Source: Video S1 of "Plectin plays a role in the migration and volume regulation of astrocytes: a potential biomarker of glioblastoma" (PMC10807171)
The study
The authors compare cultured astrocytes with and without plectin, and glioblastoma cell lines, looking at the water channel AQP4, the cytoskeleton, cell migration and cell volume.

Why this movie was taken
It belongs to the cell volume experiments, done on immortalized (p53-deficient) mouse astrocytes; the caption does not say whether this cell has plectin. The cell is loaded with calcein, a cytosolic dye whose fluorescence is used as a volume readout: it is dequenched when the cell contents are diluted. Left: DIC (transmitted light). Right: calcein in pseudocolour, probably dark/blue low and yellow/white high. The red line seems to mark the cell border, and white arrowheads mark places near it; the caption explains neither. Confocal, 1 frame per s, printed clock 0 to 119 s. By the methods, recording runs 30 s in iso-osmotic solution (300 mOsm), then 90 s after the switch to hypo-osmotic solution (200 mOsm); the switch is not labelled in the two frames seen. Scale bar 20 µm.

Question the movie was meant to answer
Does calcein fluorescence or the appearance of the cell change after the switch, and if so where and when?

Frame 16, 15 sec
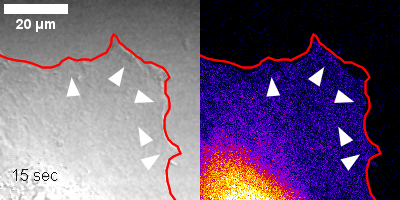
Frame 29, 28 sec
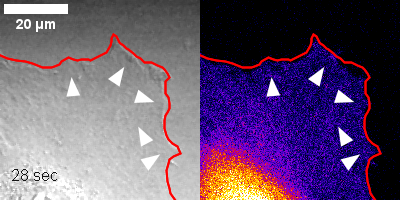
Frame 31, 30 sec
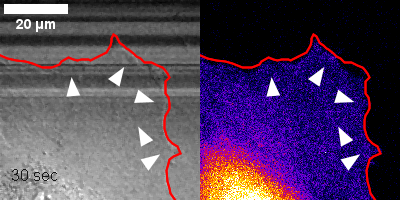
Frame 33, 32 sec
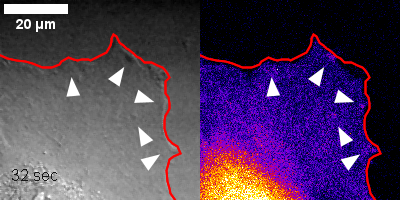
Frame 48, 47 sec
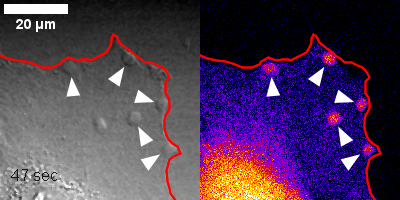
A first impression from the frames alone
Near-synchronous burst of calcein-filled blebs at a few discrete sites within seconds of the scheduled hypo-osmotic switch. Frames show no local structures at 30 s, faint patches at 32 s, distinct rounded patches at 34 s and domes of about 4 µm by 37-39 s, several with matching DIC outlines. Much of the lamella should see the same osmotic step, yet only scattered points give way, almost together and apparently only once. Known from other cells: hypo-osmotic dilution can raise blebs. Inference: these are sites of weak membrane-cortex attachment or of fast water entry that share a similar pressure threshold. The background mentions only volume and dequenching, so local membrane failure is an unexpected output. A signal about five times that of the lamella points to extra cytosolic thickness more than dequenching.

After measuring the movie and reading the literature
Osmotic shock raises five blebs almost at once
When the fluid around one mouse astrocyte was diluted, five small blisters filled with cell dye swelled within about a second of each other at fixed spots in its thin edge and then mostly shrank again, a response the authors themselves report and measure.

Tests that cannot be run come first: this movie has no z-stack, no membrane, actin or water-channel marker and no iso-osmotic addition, and it shows one cell of unstated genotype. Cause and mechanism are therefore untested.

What is seen is clear. Stripes in DIC at 29-31 s probably mark the addition of dilute solution. Then 5 of 5 arrowheaded sites, no brighter than their surroundings before, climb 4.0- to 5.3-fold. Half-rise times lie between 33.7 and 34.8 s. The patches are 3-4 µm wide; four lie 2-3 µm from the drawn border, one 9.4 µm inside. Compared with late frames of the same brightness, DIC changes at all five, weakest at site E. The signal halves by 57-67 s, with no second burst.

Several results narrow the first reader's account. The inner site is later than the rest by about a second, beyond its error. At least three unmarked places swell 1.4- to 1.7-fold, so the response is graded rather than strictly all-or-none. Three sites do not fully recover. A change in lighting or focus accompanies the switch, but it is uniform, with no lateral drift, and cannot raise five discrete domes over 6-8 s.

Dequenching alone is too weak: the rest of the lamella rises 18%, whole cells 4-8%. I infer local thickening by cytosol, as in a bleb. Near-synchrony needs only a common stimulus; a shared threshold is not shown. Weak cortex attachment is plausible from stem cells, and water-channel patches from HEK cells, but neither is tested here.

The paper already reports the finding. It cites this video for bleb-like protrusions coinciding with calcein changes in local peripheral regions, quantifies 30 and 27 regions in Fig. 7, and names local thickening in the Discussion. Both supplements are silent on it. Hypo-osmotic blebs within a minute are also known in CHO cells.

I tested one further idea, that blebs store fluid pushed from the lamella. The lamella does fall back while the blebs stay full, but lamella near the blebs empties no sooner than lamella far away. That prediction failed, so only a lag remains, in one cell. The finding is real, ordinary for its kind and already published.

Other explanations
1) Water entry through AQP4-rich patches sets the sites, about 0.2 as main cause of site choice. For: in HEK cells dilution raises bleb-like protrusions at AQP9-rich filopodial sites. Against: no AQP4 image of this cell; the authors themselves leave it to future studies. 2) Edge folding or local release from the substrate, about 0.1. For: several sites sit at border corners. Against: the inner site, 9.4 µm away, behaves alike with a round DIC outline. 3) Mechanical effect of the addition, about 0.1. For: stripes at 29-31 s suggest disturbance; no iso-osmotic control. Against: buffer alone had no observable effect in HEK cells. 4) Focus jump as sole cause, about 0.03. For: global DIC and core change. Against: five discrete domes growing over 6-8 s, no lateral drift. 5) Dequenching alone, below 0.03. 6) Debris, below 0.02: one DIC particle crosses at about 44-56 s, without calcein and moving.

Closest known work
Nearest: PMC10807171 (source; opened in passages): same cells, dye, stimulus, structures and this very movie; only within-cell timing and positions are left as extra detail. PMC3616121 (opened in passages): brief dilution raises bleb-like protrusions at AQP9-rich filopodial sites in HEK cells and on macrophage filopodia; size grows with water pulse, buffer without effect; differs in aquaporin, cell and site. PMC7750460 (opened in passages): CHO cells at 189-63 mOsm form blebs within the first minute, retracted within 5 min; same kind, no calcein timing per bleb. PMC4255193 (opened in passages): suspended stem cells bleb at 330 to 100 mOsm, 82% against 62% of differentiated cells with stronger membrane-cortex adhesion; supports weak attachment, other geometry. PMC7140617 (word search only, no hit for bleb or calcein). PMC5709380 and PMC5532237 (abstracts only): weakened cortex and cell outline in bleb initiation.

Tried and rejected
Drift: none. Focus as sole cause: rejected as the change is uniform. Prior bright structures: baseline close to ring. Arrowhead bias: an exhaustive search finds the same five as by far the strongest. First DIC test: weak; repeated with matched brightness, positive. Flow-front order: 1 s spread over five sites, not readable, though D is late. Storage of lamella fluid in blebs: prediction of earlier emptying near blebs not met. Volume budget: not possible without optical section thickness.

